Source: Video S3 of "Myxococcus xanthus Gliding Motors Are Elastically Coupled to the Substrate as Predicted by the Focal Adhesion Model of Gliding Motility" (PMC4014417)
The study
The authors ask how gliding cells are mechanically coupled to the surface beneath them, viscously or elastically. They combine computer simulations of pairs of colliding cells, time-lapse imaging of real cells, and optical-trap measurements on beads moved by the cells' motors.

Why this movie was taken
It is the experimental example to set beside two simulated head-to-side collisions. It shows isolated rod-shaped cells, about 0.5 by 7 µm, at low density on 1/2 CTT agar at 30°C; the text indicates wild type (strain DK1622). Unlabelled cells, greyscale, inverted microscope, single panel. The authors call the cell whose side is hit the primary cell, and the one whose front end hits it the secondary cell. Images in this study were taken every 5 or 10 s; which applies here is not stated. No scale bar or clock is given. The published stills were rotated, so the movie's orientation may differ.

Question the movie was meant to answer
When one gliding cell meets another, what happens, if anything, to the shape, orientation and travel direction of each cell?

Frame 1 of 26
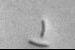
Two *Myxococcus xanthus* cells lie on agar, each a flexible rod propelled along its own long axis. Other work describes two engines: type IV pili, which extend from the leading pole and pull, and Agl-Glt gliding complexes, which assemble near the front, grip the substrate at focal adhesion sites and push the cell forward as they move toward its rear. Because those sites are spread along the body, a gliding cell is held at many points. What is unsettled is the nature of that hold. If it is viscous, like drag through slime, a sideways push should move or turn a cell fairly easily. If it is elastic, the adhesions should stretch and resist like springs, so the cell should largely keep its course. A collision supplies that push.

Here the cells are still separate. One points an end toward the flank of the other, at close to a right angle and with a gap of less than half a cell length, so it is probably the secondary cell, though a single frame cannot show which pole leads. Both bodies are already gently curved before any contact, which shows that they bend, so later curvature cannot automatically be credited to the collision.

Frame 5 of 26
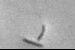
Both cells are gliding, which settles their roles. The secondary cell advances with the pole nearest its neighbour leading, while the primary cell slides along its own axis, crossing in front of it. Each covers roughly a quarter to a third of a body length, and each rear largely follows the path of its front, as expected if propulsion acts along the body axis.

The secondary cell's front bends progressively toward the primary cell's direction of travel, while its rear keeps the old heading. A narrow gap still seems to separate them, so this turn probably began before body contact. Pili pulling off-axis or a local slime track could steer the front; contact too fine to resolve here is also possible.

The primary cell straightens as it moves, perhaps because its rear is leaving a curved stretch of path. With no clear push yet, this does not test its adhesions.

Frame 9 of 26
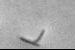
The secondary cell has now run into the primary cell's flank, in its rear third, and its front yields. A gap was still visible at first, which supports the view that the earlier turn preceded contact. As that bend relaxed, the secondary cell arrived nearly straight; then its leading tip bent again, toward the primary cell's direction of travel, and began to lie along its side. On impact its rear slows to about half its approach pace without stopping or leaving its old heading. The motors therefore probably keep pushing while the flank blocks the front, and that thrust bends the flexible body until the tip can slide sideways. Pili attached to the neighbour could also help turn the tip.

The primary cell keeps gliding along its axis by about a sixth of a body length, with no clear kink or sideways displacement at the contact; any shift is smaller than about half a cell width. That is what firmly held, elastic adhesions would predict, but contact is brief and the push unmeasured, so viscous coupling is not yet excluded.

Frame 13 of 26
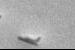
The secondary cell is turning into alignment with the primary cell by feeding its body around the bend made at contact. Its front slides along the primary cell's flank in the same direction of travel, while its rear advances by about 0.4 body length, leaving only a short tail angled outward. The bend stays near the same place on the agar and so shifts rearward along the cell. Distributed motors probably drive each segment along the path of the front; adhesions that resist sideways slip would help the bend persist, although continuing thrust or contact with the neighbour could also maintain it.

The primary cell still shows no clear rotation, bending or sideways shift, despite longer contact, which strengthens the case for firm anchoring. It moves only about a tenth of a body length, less than before. Contact may hinder it, but it had already been slowing, so the collision cannot be blamed with confidence.

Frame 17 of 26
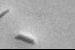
The secondary cell completes its turn and now lies side by side with the primary cell, both heading the same way. Its angled tail swings inward within about two frames, cutting slightly inside the bend instead of strictly following it. Adhesions near the rear probably hold weakly or have released, letting the stiff wall straighten the body; a model of gliding with springlike adhesions likewise leaves the rearmost point unattached (PMC4550276). The secondary cell then slides forward along the primary cell until their rears are nearly level.

The primary cell advances by about a sixth of a body length, faster than while the secondary cell was pushing into its flank. Contact along most of its side therefore does not by itself hold it back. A third, isolated cell entering the field covers nearly three times that distance, so speeds also vary widely between cells.

The body of the primary cell keeps nearly its old orientation, still favouring firm anchoring. However, the pair's leading end now curves away from the secondary cell's side. The secondary cell's front may be deflecting the primary cell's tip, or pili or slime may steer it; the cells are too close to resolve whose tip bends.

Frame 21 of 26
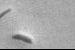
The two cells now travel as an aligned pair, advancing together by about an eighth of a body length with their rears nearly level. Neither slides far past the other, so their motors are probably driving them at similar speeds, perhaps helped by slime or surface adhesion between them.

The third cell, touching nothing visible, slows sharply and covers about the same distance as the pair, most of it early in the interval. Ordinary speed fluctuation is therefore large enough to explain changes in pace like the primary cell's earlier slowing, without any effect of contact.

A small step at the pair's front suggests that the primary cell's tip lies slightly ahead of the secondary cell's front, so the curved leading tip is probably the primary's own. The bend persists, turning its front modestly away from the secondary cell. Sideways pressure, pili or a slime path could each cause this. The bodies behind keep nearly their old orientation, consistent with firm anchoring, but aligned neighbours now push little sideways, so this interval tests it only weakly.

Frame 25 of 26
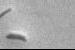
The aligned pair speeds up and steers as a unit, advancing by about 0.3 body length, more than twice as far as over the previous interval. The curve that began at the leading tips now lies nearer the rear, while staying at about the same place on the agar. Each segment therefore probably follows the front around the turn, as distributed motors whose adhesions resist sideways slip would produce. The front bend was not just a local deflection: the primary cell's heading has changed modestly, far less than the secondary cell's turn of about 75°. Pili, slime or side pressure could have set this late turn.

The secondary cell may also slide slightly forward along the primary cell: the step at the front shrinks a little as a narrow tip, probably the primary's, appears behind. If so, side contact does not lock them together, but the slip is close to what can be resolved.

The third cell has almost stopped without visible contact, further supporting ordinary speed fluctuation. The small, late course change still fits elastic anchoring but cannot prove it.

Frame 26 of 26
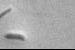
The pair keeps gliding together, advancing about a tenth of a body length in one frame, so the recent faster pace is at least maintained. The bend again stays near the same place on the agar, leaving only a short angled tail behind it, which supports each segment following the front around the turn. The positions of the two cells relative to each other do not measurably change in this single step. The untouched third cell does not visibly move, so speed varies without contact.

Overall, the secondary cell bent, turned through roughly 75° and aligned, whereas the primary cell absorbed the hit without clear displacement and turned only modestly later. This asymmetry is what springlike adhesions would predict, and it resembles the study's elastic simulation (Video S2), in which the struck cell stays straight. In the viscous simulation (Video S1) the struck cell is pushed aside by about a cell width, bends and swings round by roughly 45°. That simulated hit falls in the front half of the cell rather than near the rear, and the force here is unmeasured, so one collision favours elastic coupling without proving it.

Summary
Each *Myxococcus xanthus* cell is a flexible rod. From other work, type IV pili pull at its leading pole and Agl-Glt complexes push against adhesions along its body. Frames 1–26 span roughly 2–4 min if every 5 or 10 s image was kept.

In frames 1–5 the primary cell glides across the secondary cell's path, and the secondary cell's front already bends before visible contact. By frame 9 the secondary cell has hit the primary cell's rear third, its rear has slowed to about half its approach pace, and its tip bends toward the primary cell's heading. Through frame 13 its rear speeds up again and feeds the body around a bend nearly fixed on the agar, probably because distributed motors push it forward while adhesions resist sideways slip. By frame 17 its tail has swung in and the cells lie side by side. The primary cell shows no clear kink or sideways shift during the hit; any shift is below about half a cell width. By frame 17 the front of the pair curves modestly, and by frame 26 most of both bodies have followed.

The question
The movie answers this clearly for the secondary cell and partly for the primary cell. The secondary cell bends at its front, turns about 75° from its heading at contact, and continues alongside the primary cell in the same direction (frames 9–17). The primary cell keeps its shape, orientation and course through the push (frames 9–13), though it glides more slowly. It turns by perhaps 15–20° only after alignment (frames 17–26), and the cause is unclear. Neither cell visibly reverses. This asymmetry fits elastic adhesions that resist sideways displacement. It resembles the study's elastic simulation (Video S2), where the struck cell stays straight, more than the viscous one (Video S1), where it is pushed aside by about a cell width, bends and swings round by roughly 45°. However, the simulated hits fall in the front half of the cell, and this is one collision with unmeasured force and a hit near the rear. It favours elastic coupling but cannot settle it without more collisions and the trap data.

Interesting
1. The secondary cell's front bends toward the primary cell's heading before visible contact (frame 5), then relaxes. Pili or slime may steer it; unresolved contact is possible. Confidence is moderate for the bend and low for the cause. Test: image labelled pili and slime at higher resolution, and compare *pilA* mutants, which lack pili.

2. The secondary cell's tail swings slightly inside the bend rather than following it to the end (frames 13–15). Rear adhesions may hold weakly or release, letting the stiff body straighten; a springlike-adhesion model also leaves the rearmost point unattached (PMC4550276). Confidence is moderate for the swing and low for the cause. Test: image AglZ-YFP, an adhesion-site marker, during such turns, and measure tail recoil.

3. The aligned cells turn together, yet the secondary cell may slip slightly forward (frames 21–25). Side contact may guide direction without locking speed. Confidence is high for the shared turn and low for the slip. Test: label the two cells differently, track their tips, and compare pairs with lone cells, since the untouched third cell also changes speed.

